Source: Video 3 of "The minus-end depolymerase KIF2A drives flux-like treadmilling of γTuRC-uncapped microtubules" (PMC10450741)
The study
The authors use purified proteins on glass, with no cells, to test how the human kinesin-13 KIF2A, a member of a microtubule-depolymerising kinesin family, acts on microtubule ends, alone or with other proteins found at spindle poles.

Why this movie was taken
It tests KIF2A on dynamic microtubules at a raised tubulin concentration (22.5 µM pig brain tubulin with GTP), where microtubules grow faster and undergo fewer catastrophes. Microtubules grow from short GMPCPP-stabilised seeds attached to the glass by biotin-NeutrAvidin; methylcellulose keeps filaments close to the surface. Tubulin is magenta; seeds carry more fluorescent tubulin, so they look brighter than the segments grown from them. 20 nM mScarlet-KIF2A is cyan. ATP is present. TIRF microscopy at about 33°C, single merged panel. The printed clock (read as min:s) runs from 00:00 to 20:00 over 301 frames, about 4 s apart. Yellow arrowheads were added by the authors to follow one end of selected microtubules. Scale bar 5 µm.

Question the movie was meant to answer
How do the seeds and the two ends of the microtubules behave over time with KIF2A present, and where is KIF2A found on them?

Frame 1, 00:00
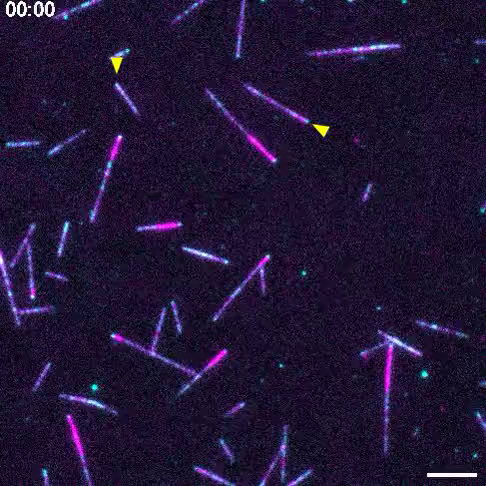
This is a minimal reconstitution of microtubule turnover: tubulin, GTP, KIF2A and ATP, with no cell around them. Tubulin adds to both ends of a GMPCPP seed, normally faster at the plus end. GTP hydrolysis behind the growing tips leaves a GDP lattice that shrinks quickly if the protective end is lost. The GMPCPP seed barely hydrolyses its nucleotide, so it should persist unless something removes it actively. Kinesin-13s do not walk. They bend terminal tubulins and use ATP to release them, and the movie asks which ends KIF2A attacks when abundant tubulin favours growth.

The microtubules are already long and the field well populated, so assembly started before the clock. Where a tubulin-bright seed is visible, it usually lies at or near one end with a single long, dimmer extension, probably the plus-end side, although one frame cannot prove polarity. KIF2A binds patchily along the grown lattice and much less on the seeds, but several exposed seed ends carry a small KIF2A spot, a possible site of action. Many microtubules, including both arrowed ones, show no obvious seed. Their seeds may already have been dismantled, but spontaneous nucleation or breakage could also explain them. Growth or shrinkage cannot yet be judged.

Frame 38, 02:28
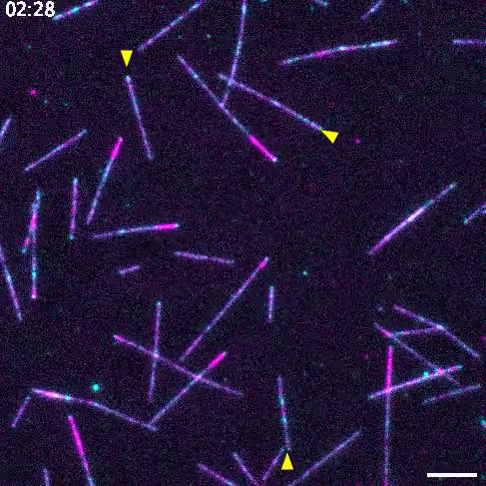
Tubulin is adding at one end of the microtubules while the other gains nothing visible. On several seeds the single extension lengthened by 4-5 µm, about 1.7-2 µm/min, so these are almost certainly plus ends. Growth is not unbroken: the microtubule below the upper arrowed one lost roughly 3 µm between 01:40 and 02:04, then began regrowing, a catastrophe and rescue despite abundant tubulin.

The exposed seed ends, probably minus ends, gained no dim extension. A few receded slightly, near the resolution limit, which would fit slow KIF2A-driven removal of GMPCPP-tubulin. KIF2A still decorates the grown lattice patchily, but most exposed seed ends hold a lasting KIF2A spot, roughly three to four times brighter than the seed behind it, which growing ends lack. That places the enzyme where slow removal would have to happen.

The arrowed ends likewise add little, although these seedless filaments slide and pivot, so position alone cannot prove subunit loss. At the lower arrow, end retreat and sliding remain indistinguishable.

An approximately 11 µm filament appeared within 24 seconds, far too fast for this growth rate. It must have settled from solution, so missing seeds need not mean dismantled seeds.

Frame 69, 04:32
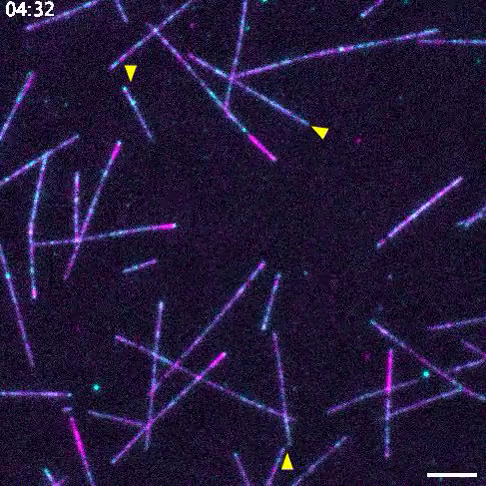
The microtubules are behaving as slow treadmills: tubulin adds at one end while the other is trimmed. Free ends on seeded extensions still advance about 2 µm/min. Several exposed seed ends have moved back, mostly by 0.2-0.5 µm, one short seed has almost lost its tubulin-bright segment, and another looks unchanged, so erosion is slow and uneven. Because these seeds are mostly anchored and most of their exposed ends keep a KIF2A spot throughout, removal of GMPCPP-tubulin by KIF2A is now better supported. The unchanged seed carries the spot too, so occupancy alone does not set the rate.

The two upper arrowed ends retreat further, roughly 0.5-0.7 µm/min, which fits faster minus-end loss from GDP lattice. On the right-hand one, the uneven tubulin labelling along the lattice has stopped moving while the end recedes, so sliding explains little of it. At these lattice ends KIF2A is only modestly and intermittently brighter than along the lattice.

Plus ends still fail occasionally: opposite the upper arrow, the microtubule lost about 4-5 µm between 03:08 and 03:28, then regrew. One filament lengthened at both ends by over 4 µm; its brighter middle suggests two overlapping antiparallel microtubules, rather than minus-end growth.

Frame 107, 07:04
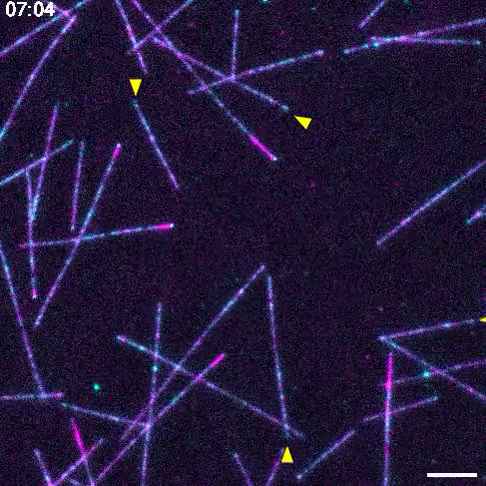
The filaments are now treadmilling clearly, with plus-end assembly outpacing continuous minus-end trimming. The upper arrowed microtubule lost about 1.8 µm from its marked end (0.7 µm/min) but gained 5.5 µm at the other, so it lengthened. Sliding alone cannot explain that; the lower arrowed end retreats more slowly. KIF2A comes and goes at these retreating lattice ends, but keeps a lasting spot on most exposed seed ends, besides binding along the lattice.

Seed ends recede only about 0.2-0.4 µm on several seeds, and one barely moves, consistent with GMPCPP-tubulin being harder to remove than GDP lattice. The short central seed has nevertheless been consumed: its tubulin-bright segment fades out by about 07:00, leaving grown lattice exposed at the minus end, so a seeded microtubule has become a seedless one.

A long upper filament has separated into two whose facing ends draw apart while their outer ends grow in opposite directions. They were probably antiparallel microtubules overlapping at their minus ends, rather than one broken polymer.

Abundant tubulin still does not abolish catastrophe: near the right-hand upper arrow, a vertical microtubule lost about 9 µm from its growing end between 06:40 and 07:04, over 20 µm/min. That burst is unlike the steady trimming at minus ends.

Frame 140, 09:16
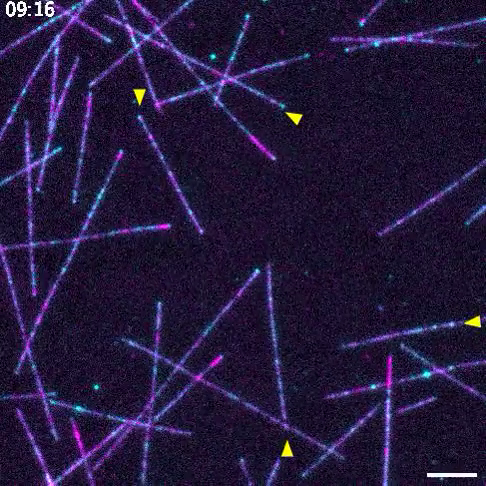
Treadmilling is now sustained and lengthens filaments. The upper-left arrowed microtubule lost about 1.5 µm at its marked end (0.7 µm/min) but gained about 5 µm at the other, and the right-hand arrowed one shows the same asymmetry, losing about 1 µm and gaining nearly 4 µm. The other two marked ends retreat more slowly.

KIF2A spots several receding lattice ends on and off, consistent with it extracting minus-end tubulin in brief visits, while most remaining seed ends hold their spot. Most exposed seed ends lost only 0.1-0.3 µm. The microtubule left of centre lost about 0.5 µm and its seed is now a small remnant, while a short seed lower in the field has lost its tubulin-bright tip altogether. The central microtubule whose seed went earlier now recedes about 0.3 µm/min, roughly twice its pace while GMPCPP-tubulin remained, which fits the grown lattice being easier to dismantle.

Plus ends still switch. The lower arrowed microtubule lost over 3 µm from its growing end near 07:48, most of it within 8 s, then regrew. A seedless microtubule near the lower right shrank from roughly 7 to under 2 µm by 07:28, then regrew to almost 4 µm. Its rescue without a visible seed suggests that plentiful tubulin can restart growth on the dynamic lattice, limiting net loss.

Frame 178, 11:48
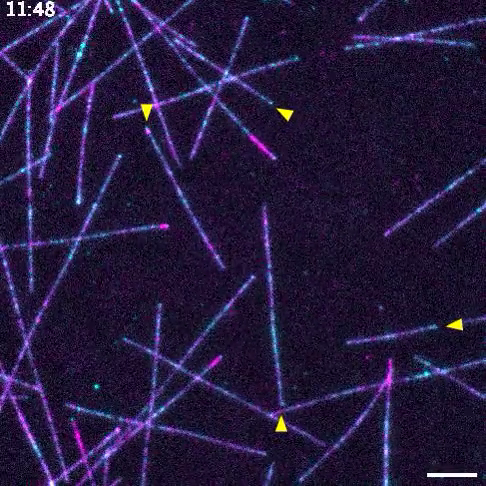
Treadmilling continues, and another seed has now been consumed completely. On the long seeded microtubule left of centre, the tubulin-bright tip vanished by about 10:56, leaving dimmer grown lattice. KIF2A has probably removed this last GMPCPP-tubulin, since a spot of it stayed at this tip for most of the erosion, flickering in brightness. The exposed lattice has barely retreated since, so losing the seed does not trigger immediate collapse. Longer seeds lost at most about 0.4 µm.

Marked ends continue trimming at roughly 0.4-0.9 µm/min. The lower arrowed one, slower before, has now lost almost 2 µm while its opposite end gained about 6 µm.

The right-hand arrowed microtubule separates the two modes of loss. Its growing end lost nearly 5 µm by 09:40, then regrew at about 2 µm/min, while its marked end kept receding steadily. The short seedless microtubule rescued earlier has disappeared, probably by depolymerising, though detachment is possible.

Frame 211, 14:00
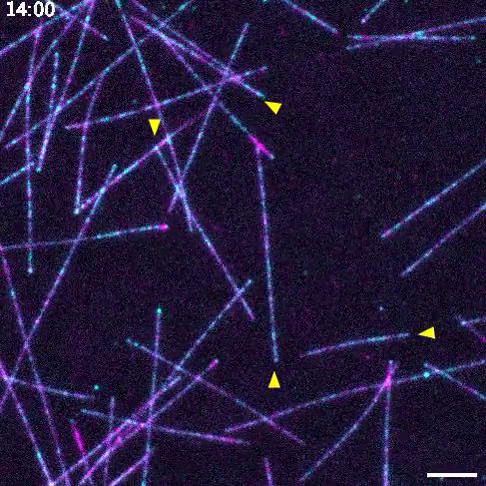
The grown microtubules keep treadmilling, but minus-end trimming now varies widely and on one filament almost matches plus-end growth. The lower arrowed end, which earlier receded below 1 µm/min, retreated about 4.5 µm (roughly 2 µm/min) while its opposite end advanced 5-6 µm, so its length hardly changed. This is true treadmilling rather than sliding: brighter and dimmer stretches of tubulin along its lattice stay in place as one end dissolves toward them and the other is built beyond them. The other arrowed ends lost about 1-3 µm, and those whose far ends can be followed gained 5-6 µm there. At the upper-left arrow, a tubulin-rich patch at the tip vanished by 12:32 as the end kept receding, again favouring subunit removal.

KIF2A spots some retreating ends, including a bright one on a vertical filament in the lower left, yet remains scattered on the lattice. Uneven KIF2A engagement could explain the varied rates. Most seeds lost 0.3 µm or less; one lost about 0.6 µm and is now a small remnant. The lattice end left of centre, quiet after its seed was consumed, has resumed receding and lost about 1 µm.

A roughly 17 µm filament appeared within 24 s by 14:00, again too fast for growth, so it probably landed from solution.

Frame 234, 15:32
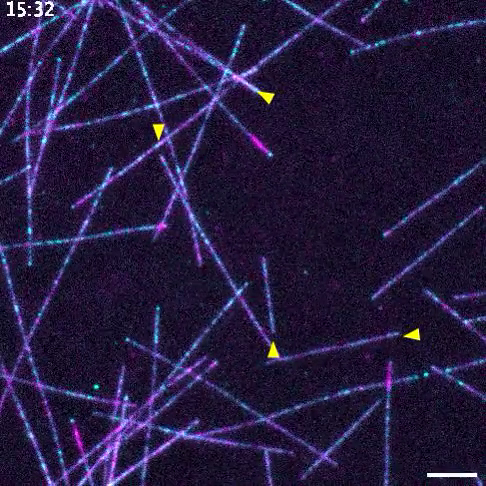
Minus-end trimming continues while one plus end fails dramatically, and the lower arrowed microtubule shows the two kinds of loss on one polymer. Its growing end, opposite the arrow, entered catastrophe after about 14:16, losing roughly 13 µm by 15:00, including 7-8 µm within 16 s. It was then rescued without a visible seed and regrew about 1.5 µm, probably because abundant tubulin rebuilt a GTP cap.

Its marked end retreated about 3 µm, mostly before 14:48, then slowed while KIF2A still visited it. The tubulin pattern along its lattice stayed put, so this was subunit loss, and KIF2A presence does not set the rate alone.

The other marked ends receded about 0.5-1 µm/min, while the two whose far ends can be followed gained 3-4 µm there. The KIF2A-marked end of the lower-left vertical filament barely moved. Visible seeds changed little.

Two other filaments disappeared by depolymerising. One at the upper right shortened from its growing end within seconds. One at the upper left went first from its KIF2A-spotted, previously receding end, probably the minus end: it lost about 3 µm in 8 s after 14:16 and 5-6 µm by 14:44, before the opposite end also collapsed. Minus ends can therefore fail rapidly too, not only by slow trimming.

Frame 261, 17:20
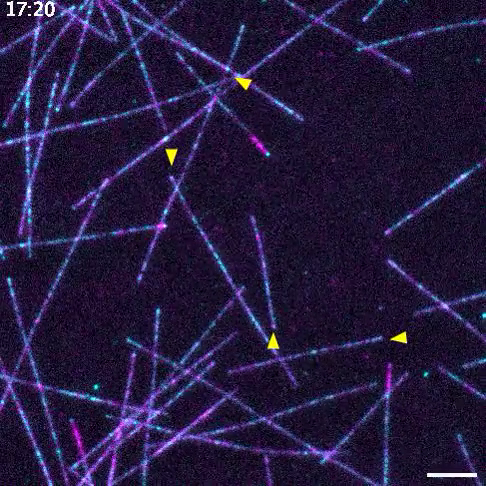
The microtubules continue treadmilling, and the clearest new event is a plus-end catastrophe beside the upper-left arrow. The long filament descending past that marked end stays long until 16:24, then loses about 15 µm by 17:04, over 20 µm/min, and regrows roughly 1 µm from a seedless tip, another rescue.

The adjacent arrowed end keeps its own pace: it recedes about 2 µm (1.2 µm/min) while its opposite end gains nearly 5 µm. The two lower arrowed microtubules likewise lose about 1-2 µm at marked ends and gain about 4 µm opposite. At the right-hand upper arrow, another microtubule growing along the same track obscures the retreat.

KIF2A still binds the lattice patchily. A bright KIF2A spot tips one seed, yet it shortens by only about 0.3 µm, so occupancy does not mean rapid GMPCPP removal. Another bright spot stays put after a filament shrinks away beneath it, so it is probably stuck to glass.

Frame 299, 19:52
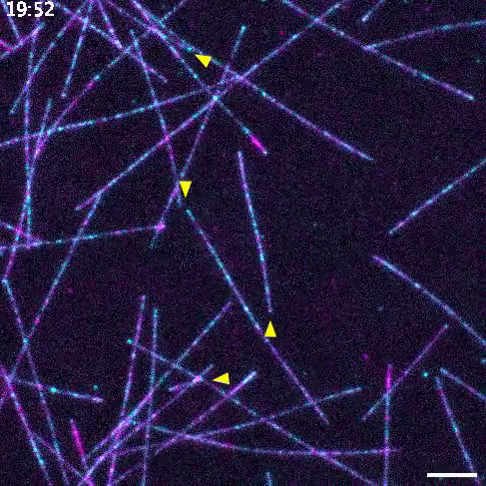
Another minus end enters the fast mode. The lower-right arrowed microtubule's marked end receded only about 2 µm from 17:20 to 19:00, then lost roughly 15 µm by about 19:40. Loss was halting at first, then ran away, with about 10 µm gone in 12 s (near 50 µm/min) from 19:24. The opposite end advanced about 6 µm over the whole interval, excluding sliding as the main cause and leaving a stub of 3-4 µm. The trimmed end probably lost whatever restrained its GDP lattice. KIF2A may have triggered this, but no persistent KIF2A cap leads the shrinkage.

A plus end left of centre turned to catastrophe at about 19:40 and lost nearly 8 µm in 12 s, about 40 µm/min. The similar peak speed at opposite ends suggests both bursts reflect intrinsic GDP-lattice disassembly.

The other marked ends kept trimming at about 0.6-1.8 µm/min, while the two with traceable far ends gained 5-6.5 µm there. The upper-left marked end did so unevenly, slipping back nearly 2 µm between 19:16 and 19:28, then pausing. The microtubule rescued beside it regrew over 7 µm. The KIF2A spot on the upper central seed flickers but is still present, with only about 0.3 µm lost.

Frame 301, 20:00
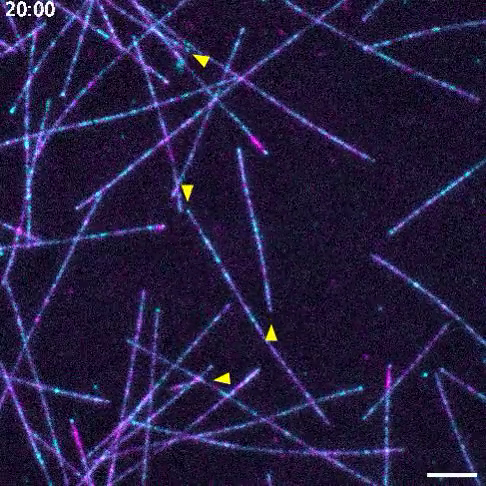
The last eight seconds catch a plus end in mid-catastrophe. The microtubule left of centre, already shrinking in the previous note, loses another 5-6 µm from the same end and has not been rescued when the movie stops. That is about 40 µm/min, the pace at which it began. Runaway loss of unprotected GDP-tubulin explains it well, and KIF2A forms no steady cap on the retreating tip.

The arrowed stub left by the minus-end burst remains about 3-4 µm long, so its fast loss has probably paused, though crossing filaments blur its ends. The other marked ends and the seeds change too little to measure, while several plus ends gain about 0.3-0.6 µm. The upper central seed still carries KIF2A at its exposed end.

Across the movie, slow trimming of seeds and minus ends alongside continued plus-end growth fits KIF2A acting preferentially at minus ends, as does its lasting place on exposed seed ends. Without a no-KIF2A control, this movie cannot prove KIF2A is responsible.

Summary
Tubulin and KIF2A here produce a treadmill: plus ends assemble GTP-tubulin while the opposite ends, almost certainly minus ends, lose subunits. At 00:00 most seeded microtubules carry one dim extension. Plus ends grow about 2 µm/min with occasional catastrophes and rescues. The exposed seed ends add nothing visible and erode slowly, some by 1-2 µm over the movie and one by only about 0.5 µm. Three shorter seeds are consumed, by about 07:00, 08:30 and 10:56, leaving grown lattice at that end. After the last, the lattice paused, then lost nearly 3 µm by 17:20. Marked seedless ends recede about 0.3-2 µm/min. The upper-left arrowed microtubule lost about 15 µm there yet lengthened from about 4 to 25 µm, because its plus end outpaced the loss. Rapid bursts interrupt this balance, mostly at plus ends, but also at two probable minus ends (14:16-14:44 and 19:00-19:40).

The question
Largely answered. Seeds shorten slowly from their exposed ends (compare 00:00, 07:04 and 11:48), and plus ends grow while minus ends are trimmed (upper-left arrow, 07:04 to 20:00). Anchored seeds, and tubulin patterns that stay still along the lower arrowed lattice as its end recedes, argue against sliding. Polarity is inferred from growth, not labelled. KIF2A binds patchily along the grown lattice and sparsely along seeds, but most exposed seed ends keep a lasting, flickering spot, commonly two to four times brighter than the seed behind; plus ends lack it, and seedless minus ends show it weakly and on and off. There is no KIF2A-free control here. In the companion movie at 12.5 µM tubulin, three seeds lose over half their length with 20 nM KIF2A, while one seed that could be measured cleanly at 2 nM hardly shortens, so KIF2A is the likely cause.

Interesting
1. Minus-end loss speeds up once the seed is gone. One central end receded about 0.15 µm/min until 07:04, as its seed was consumed, then about 0.3-0.5. Occupancy is not enough: the upper central seed kept its KIF2A spot yet lost only 0.2 µm in 13 minutes, then 0.9 µm in the last 7. GMPCPP lattice probably resists extraction. Fairly confident. Test: segmented microtubules with defined nucleotide states, with and without KIF2A.

2. Minus ends can collapse. The lower-right arrowed end lost about 15 µm between 19:00 and 19:40, peaking near 50 µm/min, while its plus end had been growing; a plus-end catastrophe ran at about 40 µm/min. KIF2A may occasionally trigger intrinsic GDP-lattice disassembly. The bursts are clear; their cause is a guess, and light damage is possible. Test: burst frequency against KIF2A dose, ATPase-dead KIF2A and illumination.

3. Trimming quickened on the upper-left arrowed microtubule, from about 0.6 to 1.4-1.6 µm/min, as it lengthened. Longer lattice might deliver more KIF2A, but ageing, some sliding or photodamage could contribute, and another marked end slowed again. Low confidence. Test: trimming rate against length with single-molecule KIF2A tracking and lattice fiducials.

